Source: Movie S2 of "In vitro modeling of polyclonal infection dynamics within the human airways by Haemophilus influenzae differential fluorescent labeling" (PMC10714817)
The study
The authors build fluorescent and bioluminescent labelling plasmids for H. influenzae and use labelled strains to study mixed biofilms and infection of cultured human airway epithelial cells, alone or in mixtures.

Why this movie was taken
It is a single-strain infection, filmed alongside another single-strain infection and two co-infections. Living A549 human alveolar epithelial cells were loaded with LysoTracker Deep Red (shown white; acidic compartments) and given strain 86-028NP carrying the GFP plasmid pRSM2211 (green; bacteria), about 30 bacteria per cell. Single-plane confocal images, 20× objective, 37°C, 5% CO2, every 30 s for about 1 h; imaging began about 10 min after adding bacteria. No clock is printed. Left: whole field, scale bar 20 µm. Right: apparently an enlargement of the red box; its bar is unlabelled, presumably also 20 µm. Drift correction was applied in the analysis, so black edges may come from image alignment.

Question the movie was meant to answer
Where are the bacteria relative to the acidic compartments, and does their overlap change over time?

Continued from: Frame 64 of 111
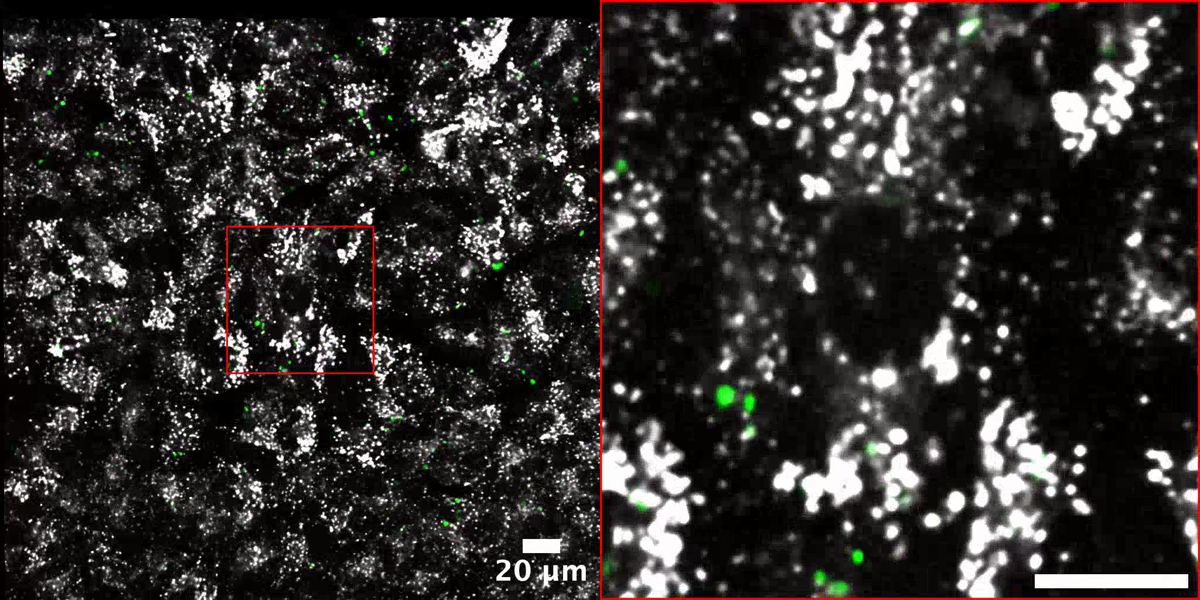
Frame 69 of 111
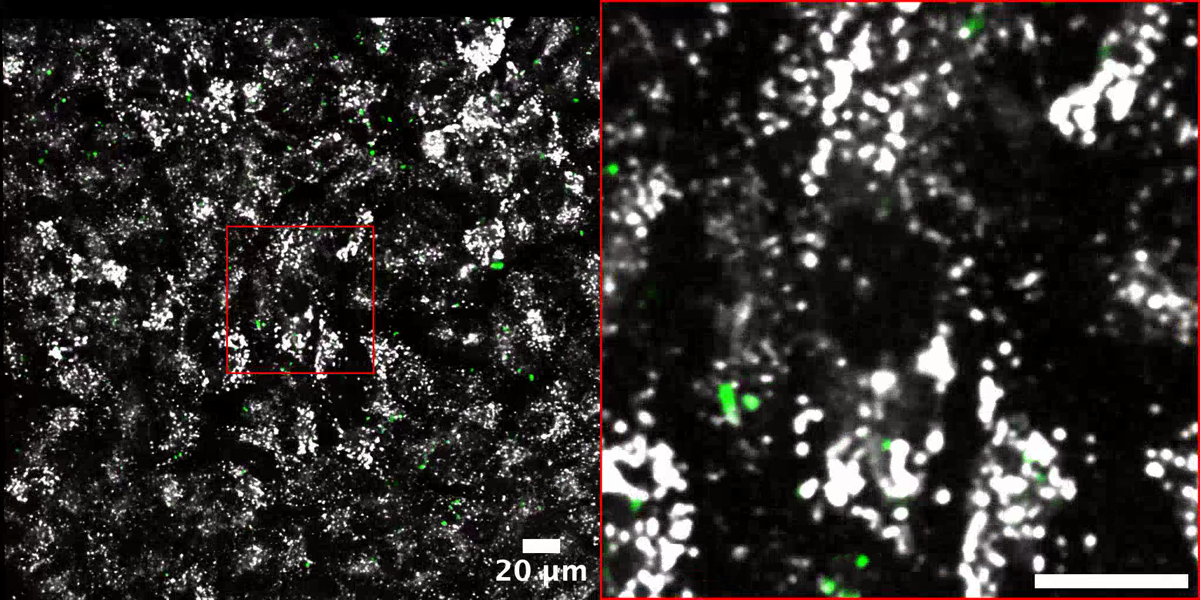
The A549 cells are still redistributing acidic vesicles around bacteria that now mostly hold their places, which again favours proximity over completed delivery. Below the probable nucleus, the bacterium that had jumped inward moves only 2-3 µm in 2.5 minutes. Its GFP stays sharp as a vesicle cluster comes against its side and remains there, so a bacterium parked beside acidic compartments fits better than one inside a strongly acidic one. The dimmer bacterium is reduced to traces of GFP at the cluster's lower edge; masking, focus and quenching remain possible.

In the neighbouring cell, vesicles string out from the top of the strip in single file, probably along microtubules or a narrow cell margin. GFP in the strip stays behind and resolves into two weak spots among vesicles, extending that association beyond five minutes.

The left-hand bacteria close up, then reopen, with the brighter body elongated; touching neighbours or a tilting cell could explain this. In the lower-left cell, GFP persists after about 24 minutes.

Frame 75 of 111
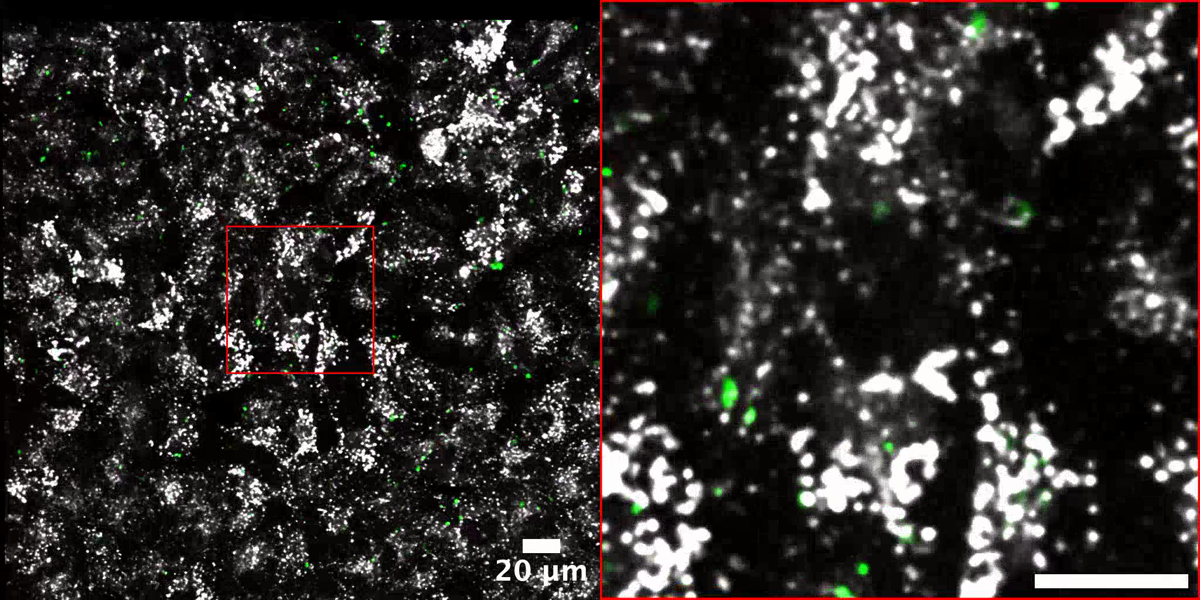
The A549 cells offer a better candidate for a bacterium in an acidic compartment. A small body carrying both GFP and LysoTracker appears just below the left-hand group, moves about 4 µm farther in 30 seconds, then slows sharply. Its signals coincide in most frames. A burst of motor-driven transport followed by tethering would fit, though it might have come from the group or risen into focus. Its surviving GFP suggests that any acidification is mild or recent.

Within the group, LysoTracker also overlaps the brighter bacterium and touches its neighbour over the last minute or two, but a vesicle beneath either could look the same.

Below the nucleus, the parked bacterium stays within 2 µm as vesicles rearrange beside it. GFP at the cluster's lower edge re-emerges and drifts 4-5 µm away from the nucleus, again favouring masking or focus over quenching. Dim GFP appears beside the nucleus's upper margin, perhaps a bacterium settling overhead. In the lower-left cell, GFP persists after about 27 minutes.

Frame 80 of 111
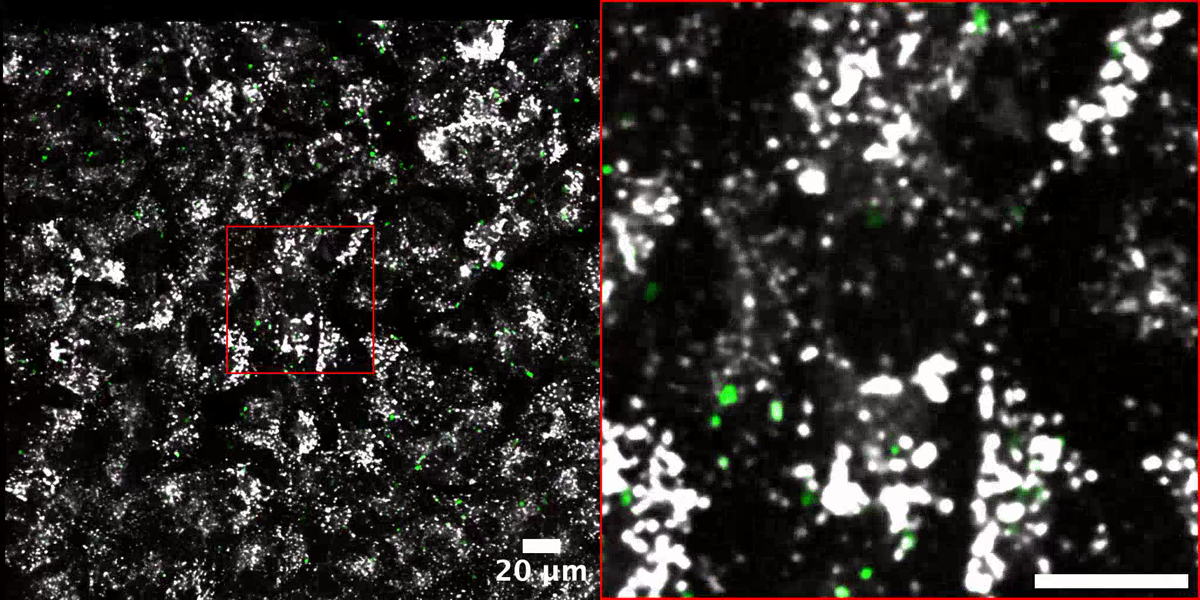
The A549 cells now give firmer support for one bacterium sharing an acidic compartment. The right-hand neighbour in the left-hand group, which a vesicle had already touched, carries GFP and LysoTracker together in every frame for 2.5 minutes. It moves about 4 µm away from its brightest neighbour, then turns back and ends roughly 6-7 µm from it. A vesicle merely crossing beneath would be unlikely to follow that turn, so the bacterium is probably enclosed in, or tethered to, an acidic compartment. A free bacterium just below shows no such centre, so GFP bleed-through is unlikely. Surviving GFP again suggests mild acidification.

The small body below the group, the earlier candidate, moves about 5 µm back toward it and then returns slightly, with weaker and less regular LysoTracker overlap. Within the group, the elongated body separates into a large and a small one; touching neighbours coming apart, or the end of a division, could explain this.

Below the nucleus, GFP reduced to a rim around a bright vesicle reappears in the same place when that vesicle shifts into the cluster. This favours masking there over quenching. The parked bacterium stays within 1 µm as vesicles regroup. In the lower-left cell, GFP persists after about 29 minutes.

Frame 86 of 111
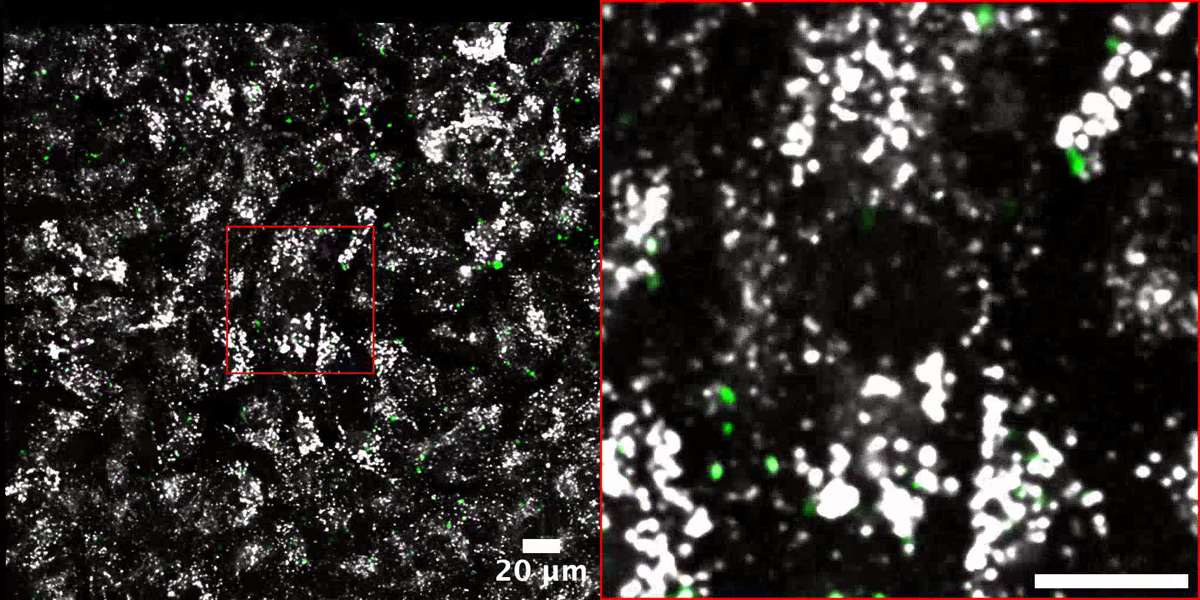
The A549 cells keep LysoTracker signal with the same right-hand bacterium that has carried it for the past several minutes, and both keep travelling together. It holds its LysoTracker centre in every frame for three more minutes while moving about 7 µm farther, with one brief reversal of 2-3 µm. Following the bacterium through two changes of direction strengthens the case for enclosure in, or tethering to, a mildly acidic compartment, though a surface bacterium dragged together with a vesicle, or dye held by the bacterium itself, remains possible. The small body below the group shifts within about 2-3 µm, shows as two bodies for two frames, then as one brighter body; division, a newcomer or rotation could explain this.

Bacteria elsewhere are still mobile. In the cell beyond the nucleus, at upper right, bright GFP appears at the lower end of a second vesicle strip within a minute, too fast for growth, probably arriving from another plane. Below the nucleus, the parked bacterium creeps about 5 µm away from it with GFP intact at first, then weak. In the lower-left cell, the long-lasting GFP flickers and is no longer clear; vesicle masking, focus and quenching cannot be separated.

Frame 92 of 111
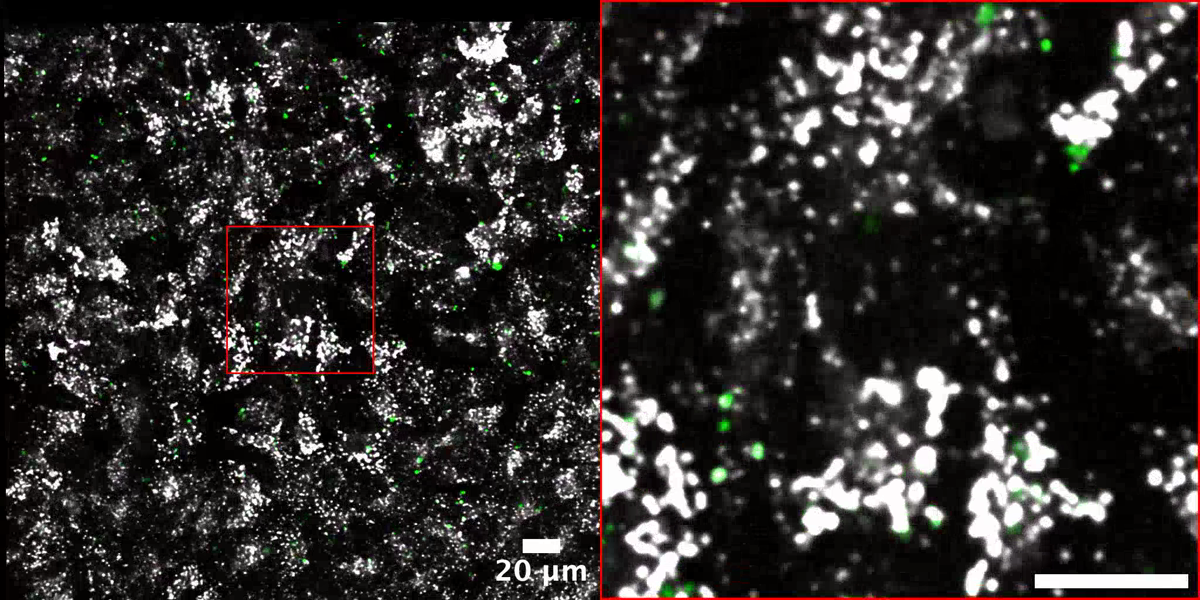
The A549 cells now hold LysoTracker with three of the four left-hand bacteria, and the group has stopped travelling. Each bacterium stays within about 2-3 µm for three minutes. The right-hand bacterium keeps its LysoTracker centre, extending that association to about ten minutes. The lower body keeps one in most frames, and the uppermost, first only flanked by a vesicle, shows one over the last two minutes. The second bacterium is about as bright in GFP but shows none, so a diffuse background or GFP bleed-through is unlikely. Mildly acidic compartments held in place fit, but vesicles lodged under surface bacteria do too.

The lower body alternates between two bodies and one, which makes the division I suggested unlikely; two neighbours rocking through the focal plane fit better.

In the upper-right cell, a bright bacterium enters beside the second vesicle strip and moves about 4 µm, clear of vesicles, while GFP at that strip's lower end stays put. Dim GFP at the left edge of the cluster below the nucleus disappears; masking, focus and quenching remain possible. In the lower-left cell, only traces of GFP persist.

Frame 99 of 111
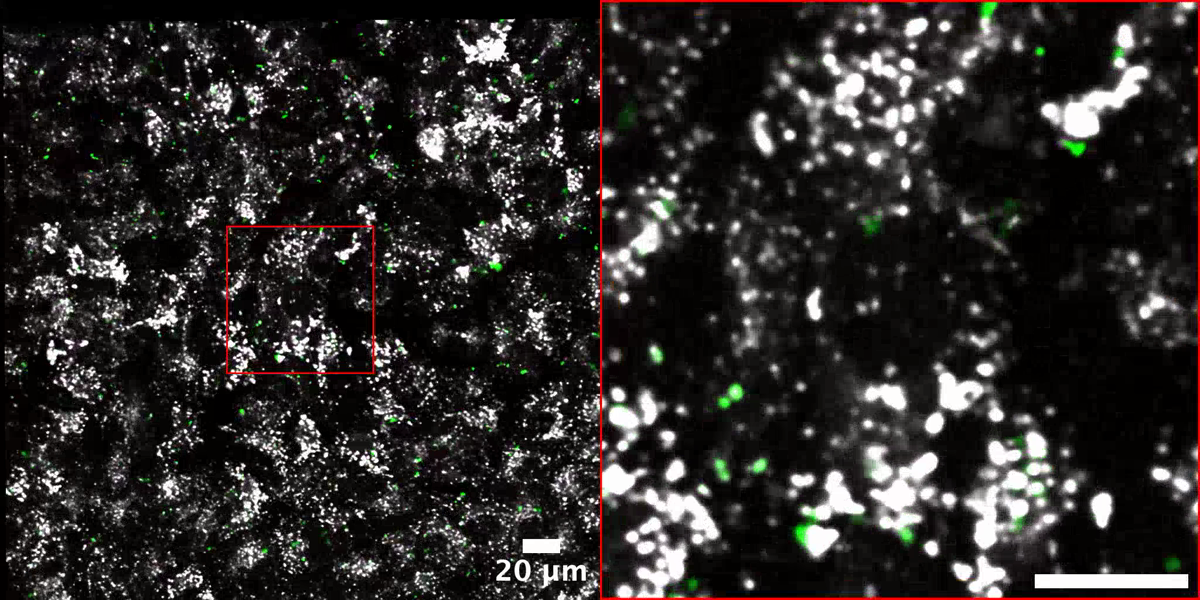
The A549 cells hold most nearby bacteria in place, but one leaves the left-hand group's lower body and shuttles, so the group had only paused. It moves about 6 µm toward the upper bacteria in a minute, turns back about 3.5 µm, goes up again, then appears to rejoin its starting neighbour. This back-and-forth fits intracellular transport, twitching or a loose surface tether, and supports two bacteria rather than a division. Its LysoTracker centre is clear at times but not at each step, weakening a shared compartment, whereas the right-hand bacterium keeps one within 2-3 µm.

GFP returns at the left edge of the cluster below the nucleus, growing from a rim to a bright body within about a minute, then staying beside a large vesicle. Unmasking or arrival from another plane fits better than quenching or growth. GFP at the cluster's underside also stays put.

In the cell to its right, several GFP spots persist among loosening vesicles, some overlapping LysoTracker; enclosure is possible, but so is overlap in depth.

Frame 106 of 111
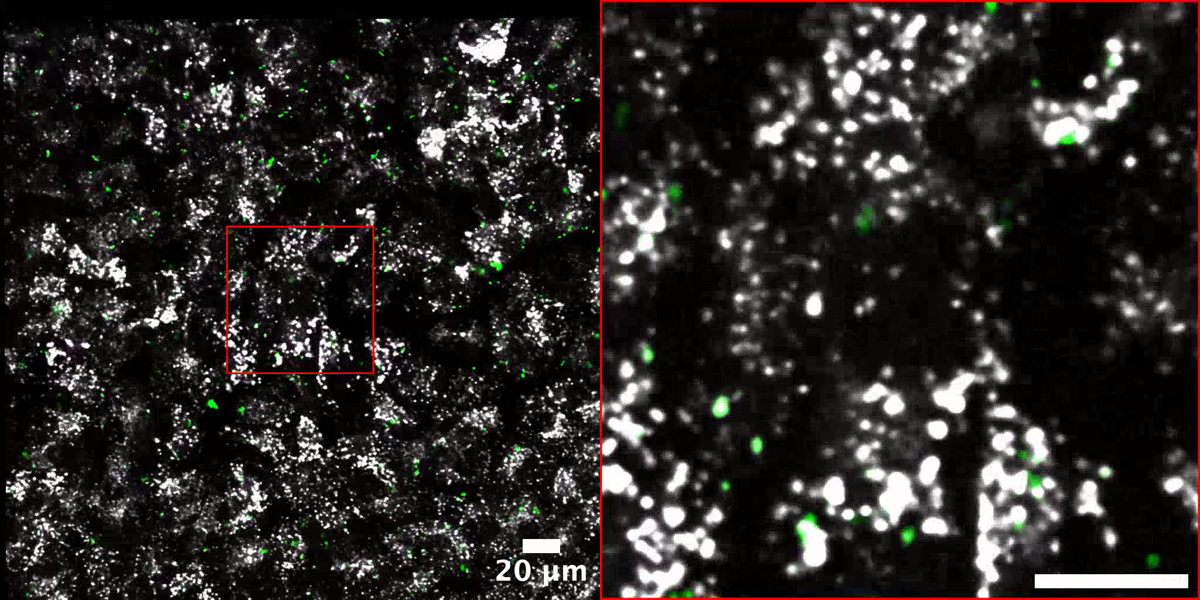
The A549 cells now offer a new candidate for shared enclosure. In the left-hand group, two touching bacteria close within a minute into one bright, elongated body, which keeps a LysoTracker centre while moving only about 2 µm and becoming more compact. Two bacteria settling into one mildly acidic compartment would fit; so would a tilting pair above a vesicle. The right-hand bacterium also keeps its LysoTracker centre, now for about 17 minutes, though more weakly. The lower pair instead parts by about 7 µm in 30 seconds, and one member is later lost from view, supporting loosely associated neighbours.

GFP at the left edge of the cluster below the nucleus stays against its large vesicle and spreads along it as that vesicle reorients. This is lasting contact, not proven fusion. In the upper-right cell, vesicles draw partly over the GFP at the second strip's lower end.

In the cell to the right of the cluster, vesicles line up along a straight edge, probably a cell margin, and fewer GFP spots remain clear. Bright GFP arrives just outside the enlarged region, probably a small clump settling. Across the field, GFP bodies rise by about 30% in 3.5 minutes, again too fast for growth alone, while LysoTracker signal weakens; a focus shift or dye loss fits as well as loss of acidity.

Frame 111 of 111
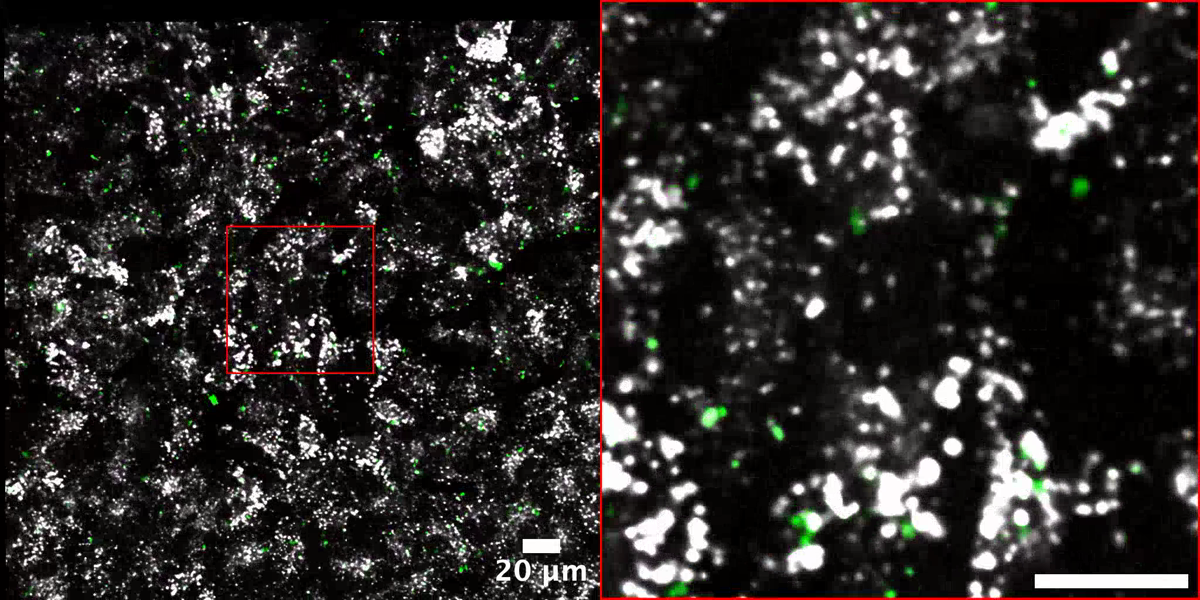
The A549 cells end the hour without clearly delivering bacteria into acidic compartments: contact is frequent, but lasting shared movement is rare. In the left-hand group, the compact body puts out one small GFP body, then a second, within about 1.5 minutes, and one is lost again by the end. This weakens my idea that two bacteria were settling into one compartment; loosely touching neighbours fit better. The main body still keeps a LysoTracker centre. The right-hand bacterium, which had carried one for about 17 minutes, moves about 2 µm and loses most of it while its GFP stays, so even the longest association is not clearly permanent.

At the left edge of the cluster below the nucleus, the large vesicle shifts away as GFP stays and resolves into several bright bodies, favouring adjacency over fusion. In the upper-right cell, vesicles mostly cover the second strip's GFP, probably masking it. Bright GFP appears in two vesicle-poor places in the last two frames, one gone after a single frame and the other only in the final frame. The first was probably drifting through, so free bacteria probably remain about 65 minutes after infection.

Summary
A549 cells continually move acidic endosomes and lysosomes, probably along microtubules, while *H. influenzae* settles among them. At about 10 minutes after infection, the enlarged region held three clear GFP-labelled bacteria. Between about 14 and 18 minutes this rose to eight or nine, and by the end to about twenty. Across the whole field GFP bodies rose about sixfold in 55 minutes, unevenly, with jumps of about half in three minutes. That is faster than growth, so settling probably dominates, helped by focus shifts, since counts rise when LysoTracker dims.

Vesicles repeatedly touched, covered and left bacteria. GFP often faded and returned, notably below the probable nucleus from about 26 minutes, which favours masking or focal movement over lasting acid quenching. One bacterium in the lower-left cell kept GFP beside vesicles for roughly half an hour, until about 50 minutes. From about 36 minutes, a few bacteria in the left-hand group kept LysoTracker signal for minutes; one kept it for about 17 minutes while moving and reversing, then lost most of it. At about 65 minutes many bacteria were beside acidic compartments, and a few probably remained free.

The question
The movie answers this partly. Bacteria lie mostly beside acidic compartments or in the gaps between them, and partial overlap is common but usually brief (frames 26, 40, 64). Contact does increase, and not only because more bacteria are visible. In the whole field, about 27% of GFP bodies touch LysoTracker signal in the first seven minutes, against 30% expected by chance; by frames 76-90 it is about 47% against 30%, and near the end about 41% against 26%. The excess over chance grows over roughly the first 35-40 minutes, then levels off. The exact percentages depend on the threshold, but early-to-late growth does not. Bright vesicles hide GFP, so true overlap is underestimated.

The best candidate for a shared compartment is the right-hand bacterium of the left-hand group, which keeps a LysoTracker centre through about 7 µm of travel and two reversals (frames 72-107). Separations and lost overlap elsewhere (frames 99, 111) limit that claim. One plane without a membrane marker cannot prove enclosure; in other work on cultured airway epithelium, over 99% of associated bacteria were adherent rather than internal after 4 hours (PMC10167379).

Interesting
1. Some bacteria travel steadily or reverse: one went about 6 µm at roughly 3 µm per minute by frame 20, another shuttled in frames 92-99. Twitching, host transport or surface drag could explain this. The motion is fairly certain, the cause is not. Compare a *pilA* mutant and nocodazole-treated cells, with a membrane marker.

2. Bacteria in the left-hand group part and rejoin within minutes (frames 40-52, 92-111), suggesting loose clusters that might seed microcolonies. I am moderately confident, because focus changes can mimic splitting. Fast three-dimensional imaging with adhesin mutants would test cohesion; mixing two fluorescent labels would separate joining from division.

3. A few bacteria keep GFP alongside LysoTracker (frames 58-107), which could mean mildly acidic compartments or delayed maturation. Nearby free bacteria show no such centre, so GFP bleed-through is unlikely, but vesicles may lie beneath bacteria or dye may bind them. Confidence is low to moderate. Test with a ratiometric pH sensor in bacteria, outside-only antibody staining, LAMP1 labelling and bafilomycin.

